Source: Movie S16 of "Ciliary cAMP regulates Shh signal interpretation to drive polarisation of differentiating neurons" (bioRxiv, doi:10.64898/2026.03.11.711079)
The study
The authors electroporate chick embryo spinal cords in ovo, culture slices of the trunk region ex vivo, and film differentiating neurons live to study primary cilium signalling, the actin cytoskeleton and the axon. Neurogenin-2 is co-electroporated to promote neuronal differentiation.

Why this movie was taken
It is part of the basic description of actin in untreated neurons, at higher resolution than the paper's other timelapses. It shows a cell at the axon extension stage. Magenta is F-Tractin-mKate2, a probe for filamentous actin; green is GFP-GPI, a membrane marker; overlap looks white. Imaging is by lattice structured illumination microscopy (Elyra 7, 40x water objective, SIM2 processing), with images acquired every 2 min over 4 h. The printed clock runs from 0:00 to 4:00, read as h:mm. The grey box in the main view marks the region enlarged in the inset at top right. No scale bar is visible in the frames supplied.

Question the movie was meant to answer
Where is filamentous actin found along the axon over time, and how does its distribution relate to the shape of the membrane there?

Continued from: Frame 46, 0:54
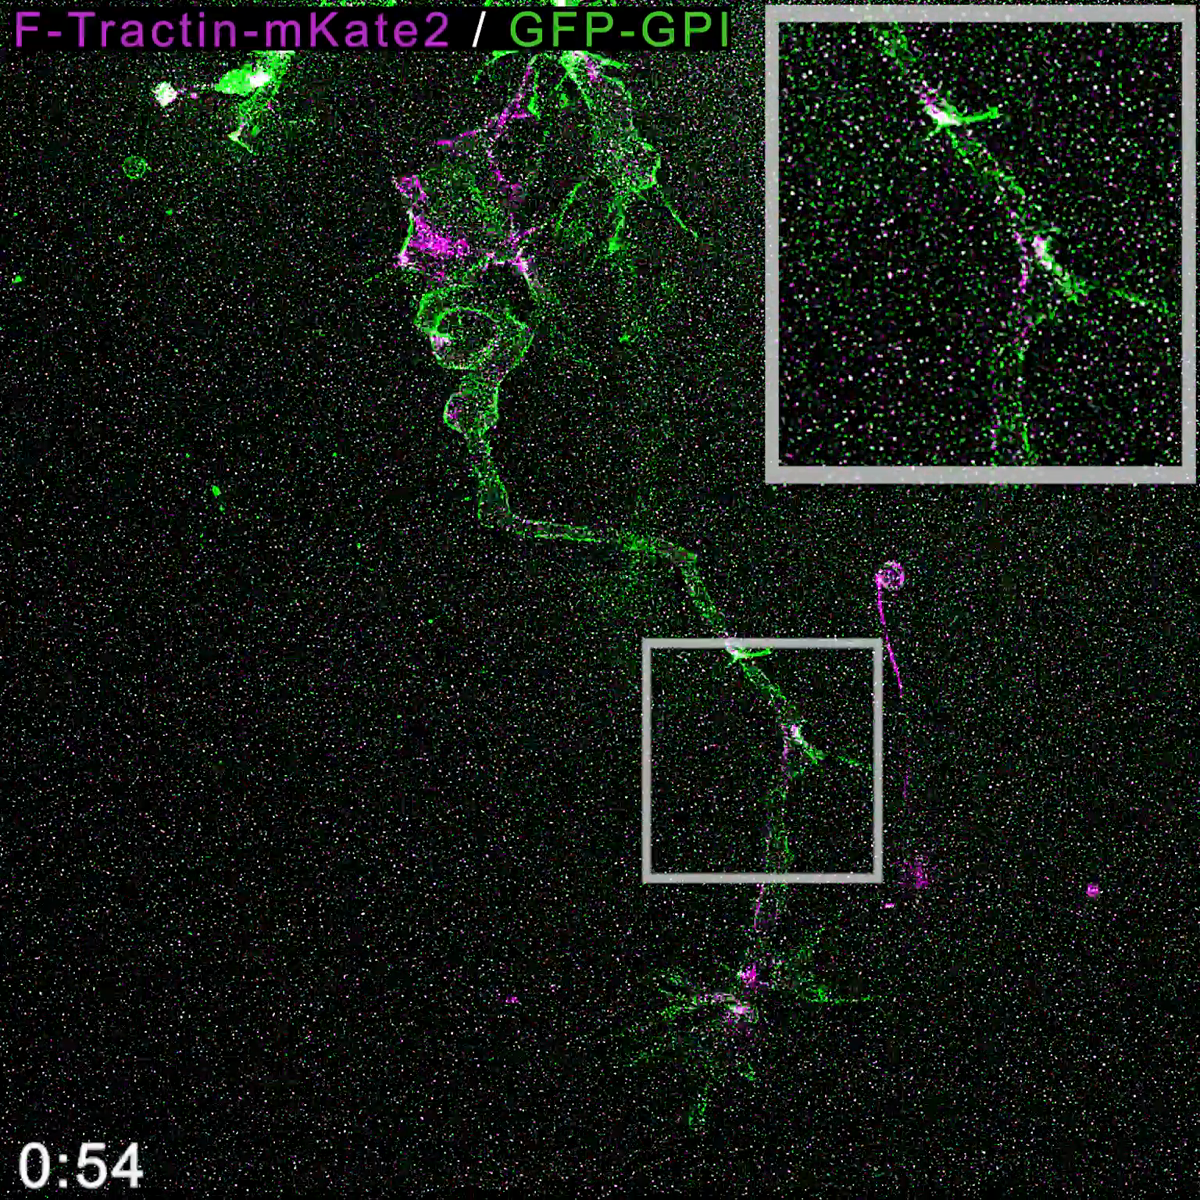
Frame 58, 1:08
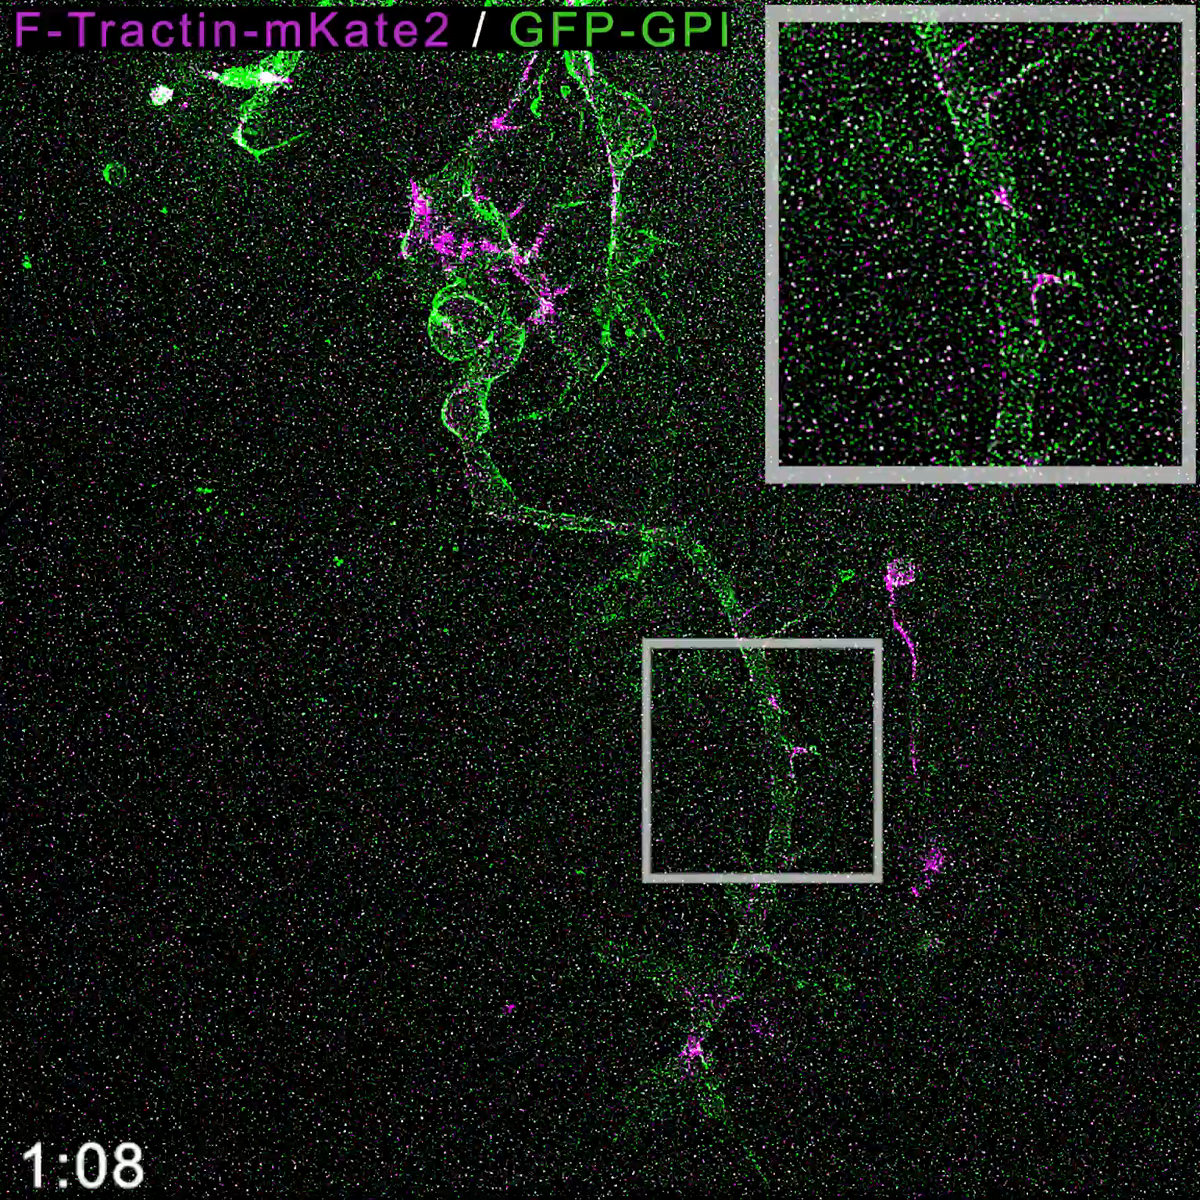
The axon now sends F-Tractin off the shaft and into a side protrusion, while the growth cone makes a clear advance. At the mid-shaft focus, a second patch appears on the shaft just distally by 0:56 while the first remains, favouring local assembly of that patch over simple travel. At 1:00 the new patch puts a spur toward a flare of membrane beside it; by 1:02 F-Tractin lies along the flare's edge, and by 1:04 it sits wholly within the protrusion, at least a shaft width from the shaft. It therefore appears to migrate out along the protrusion, by movement of the network or by assembly at one end and loss at the other. By 1:06–1:08 the protrusion shrinks and the F-Tractin lies back near the shaft in a short spike, as the shaft widens and straightens.

The site nearer the cell body lengthens its projection from 0:58. Actin is dense at its base at 1:00, then weakens, yet the process persists with a small membrane-rich tip: strong basal actin may help launch it but is not needed to hold it. The second bend grows a membrane-rich process with little F-Tractin.

The growth cone's F-Tractin core stays put until 1:02, then lies further distally by 1:06, with older lateral filopodia left near a narrow neck. This fits new shaft consolidating as the actin-rich centre moves on. Beside the axon's origin, a corner of the actin-rich body, where F-Tractin had gathered, pushes out a short process with an actin-rich node by 1:04.

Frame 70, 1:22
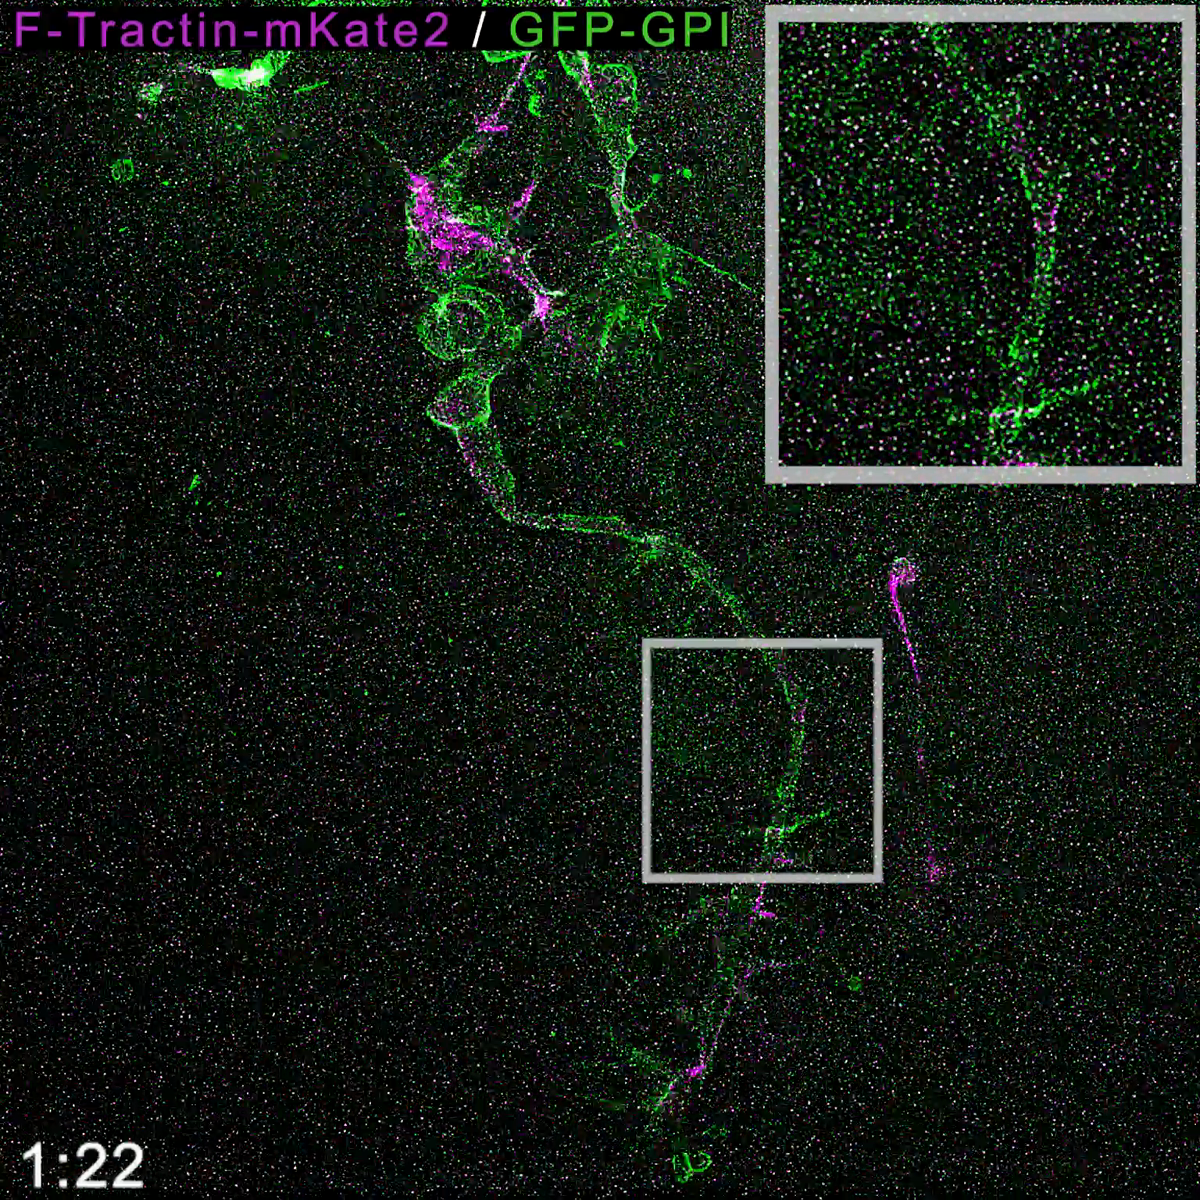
The axon is dismantling its proximal side processes and opening new protrusion sites nearer the growth cone. The long process on the cell-body side loses its visible link to the shaft by 1:10; its membrane-rich tip lingers, then disappears by 1:18. Retraction, or breakage of a very thin neck, could explain this. The mid-shaft spike is lost by 1:10, and its neighbouring F-Tractin patch fades by 1:14.

Further distally, F-Tractin gathers on the shaft from about 1:12 and forms a compact focus by 1:16–1:18. A thin membrane process already leaves beside it at 1:16, so actin does not clearly come first at the site as a whole; but another process, on the opposite side, lengthens only at 1:20–1:22, after the focus has formed. The intervening shaft stays weakly labelled, favouring local assembly over a travelling wave. At the second bend, F-Tractin becomes concentrated as the process shortens, again consistent with contraction during withdrawal.

The growth cone narrows from a fan to a slender, actin-rich neck. Its rounded membrane tip reaches well beyond its 1:08 position by 1:20, while the F-Tractin core gains little, so membrane extends ahead of the actin-rich centre. Nearby, another process, probably a second neuron's, spreads a growth cone-like fan and shoots out a long filopodium by 1:18.

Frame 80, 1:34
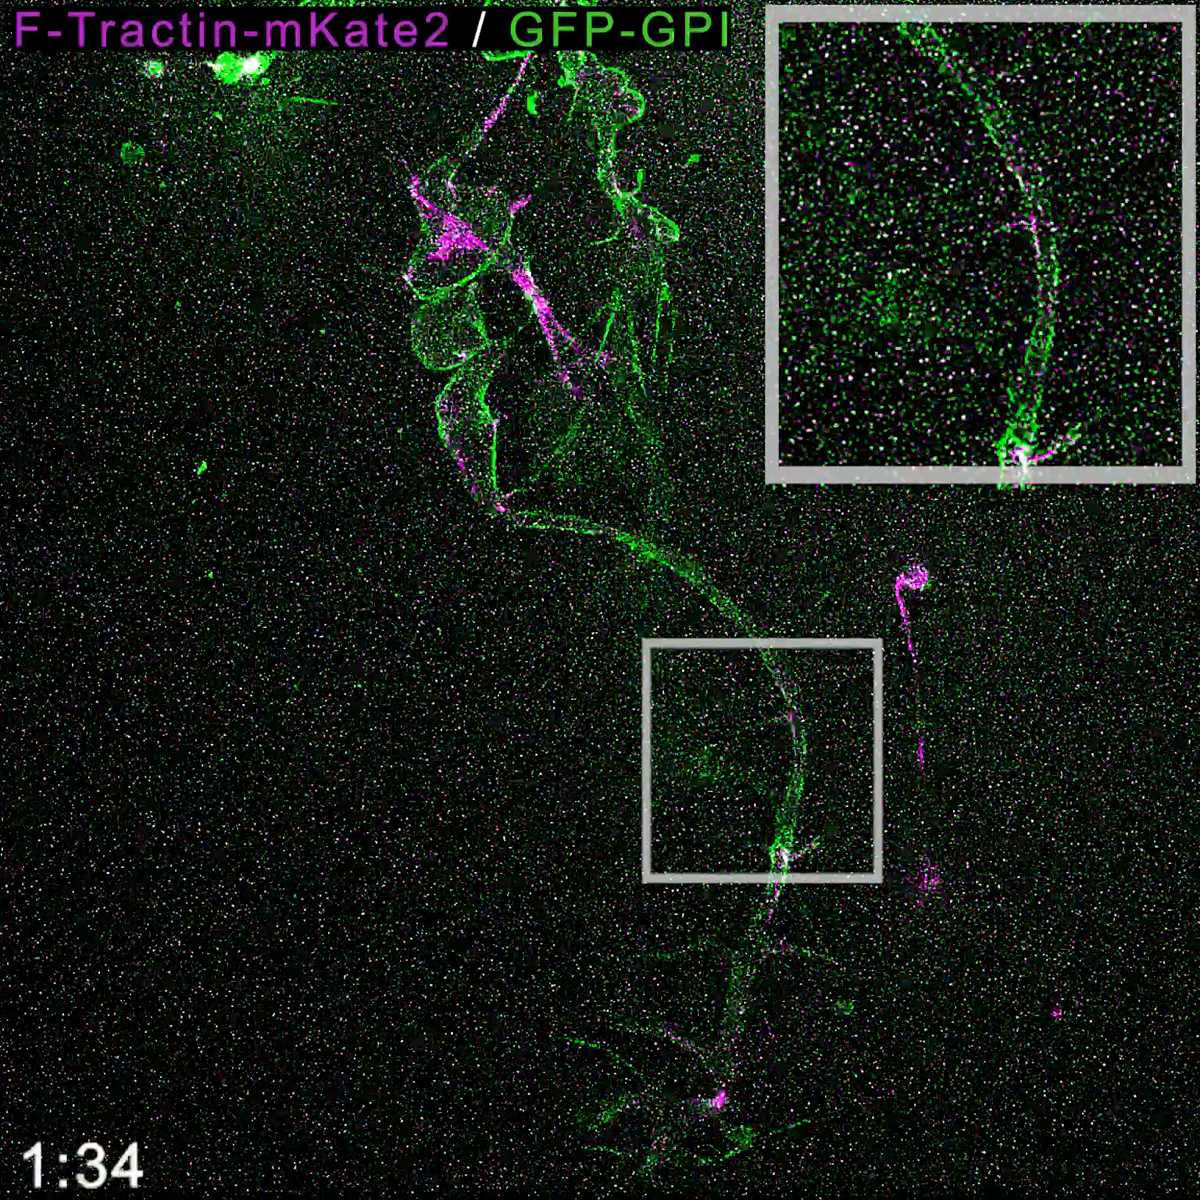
The growth cone reopens from its slender state into a broad fan of filopodia. The rounded tip seen at 1:22 is gone by 1:24, so it was transient and did not mark a settled, narrowed growth cone. F-Tractin condenses into a compact focus at the fan's base by 1:32–1:34, slightly distal to its earlier position, suggesting modest advance.

In the enlarged segment, the distal focus brightens from 1:26 and drifts toward the growth cone. It reaches out on one side at 1:30, then carries an actin-based process on the other by 1:34, again showing that one site can seed successive protrusions. The drift is compatible with slow transport or biased assembly, though shaft movement may contribute. Further proximally, a small F-Tractin spike forms by 1:32.

The second bend smooths as its remaining protrusion disappears, while the proximal shaft swells toward the first bend. Beside the cell body, an actin-rich process lengthens and splays, and the neighbouring growth cone's fan collapses into trailing strands.

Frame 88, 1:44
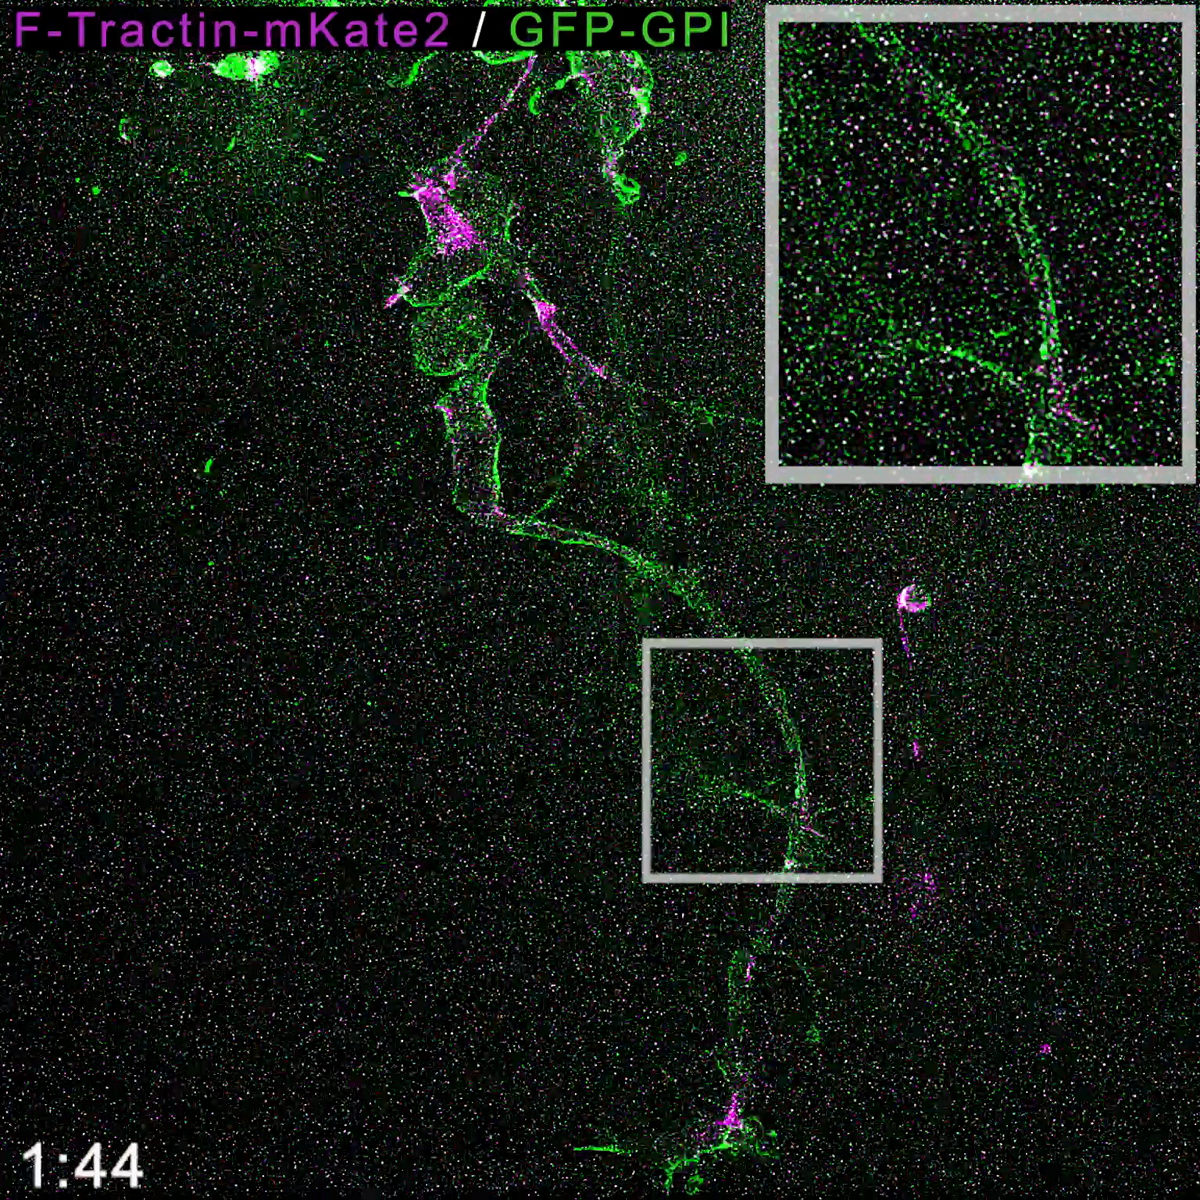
The growth cone collapses its fan and then rebuilds it slightly further on. Most filopodia are lost by 1:40, leaving a compact tip with F-Tractin drawn into a wedge at its neck. By 1:44 membrane lobes spread again ahead of a slightly more distal actin core, consistent with advance in small steps between collapse and re-spreading.

In the enlarged segment, the bright focus loses its side process and shrinks to a small spot with little further displacement, so its earlier drift was not sustained. The shaft narrows there, and the proximal actin spike is also lost. Just above the focus, F-Tractin gathers and forms a spike by 1:42–1:44, opposite a long membrane-rich process with little F-Tractin. That process first appeared as a detached stretch at 1:36, so it may have come into the focal plane or be another cell's process making contact, rather than growing from this shaft.

The neighbouring growth cone retracts to a rounded, actin-rich tip by 1:40, completing its collapse.

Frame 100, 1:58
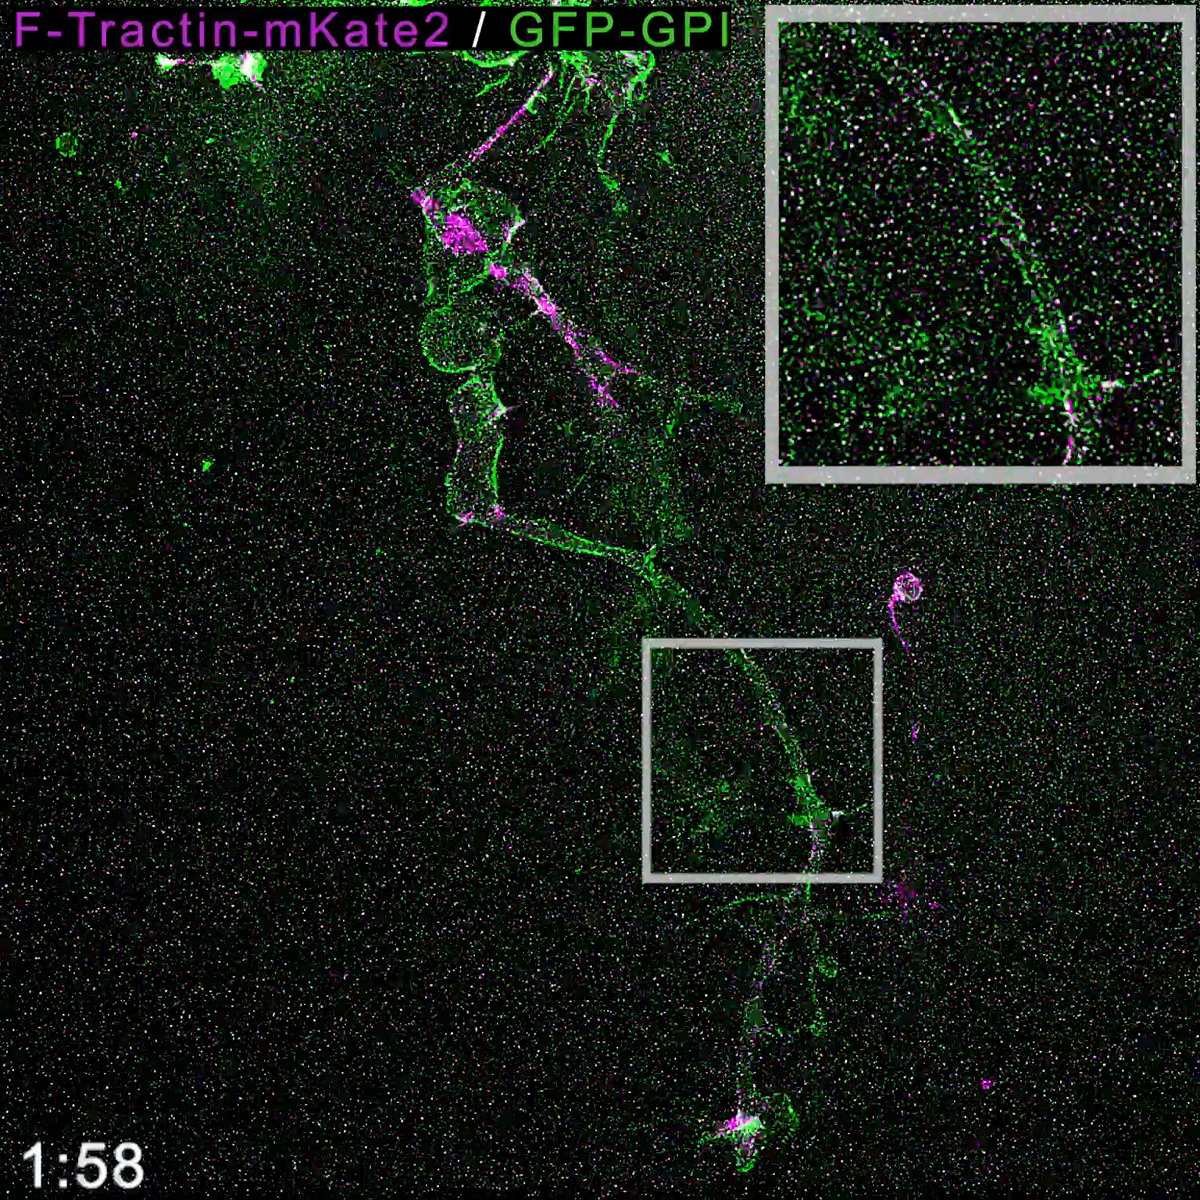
The axon builds a pair of neighbouring side processes in the enlarged segment, then largely strips them of actin and starts again. By 1:46 F-Tractin forms two separate foci, each giving rise to a process on the same side. The lower process becomes strongly F-Tractin-rich by 1:50, while the upper is mainly membrane beyond its actin-rich base, so shaft protrusions differ in actin content. By 1:54 both foci have weakened and the processes are faint. Membrane then flares on both sides of the shaft by 1:58, with F-Tractin in one projection and just distally in the shaft. Repeated local assembly explains this better than one travelling patch.

The earlier membrane-rich process opposite loses its link to the shaft by 1:48, leaving diffuse membrane away from it; its origin stays uncertain.

The growth cone compacts, regrows filopodia around 1:54, then rounds up again with almost no net advance. Meanwhile the second bend sharpens again, probably through changing tension, and the actin-rich process beside the cell body forks.

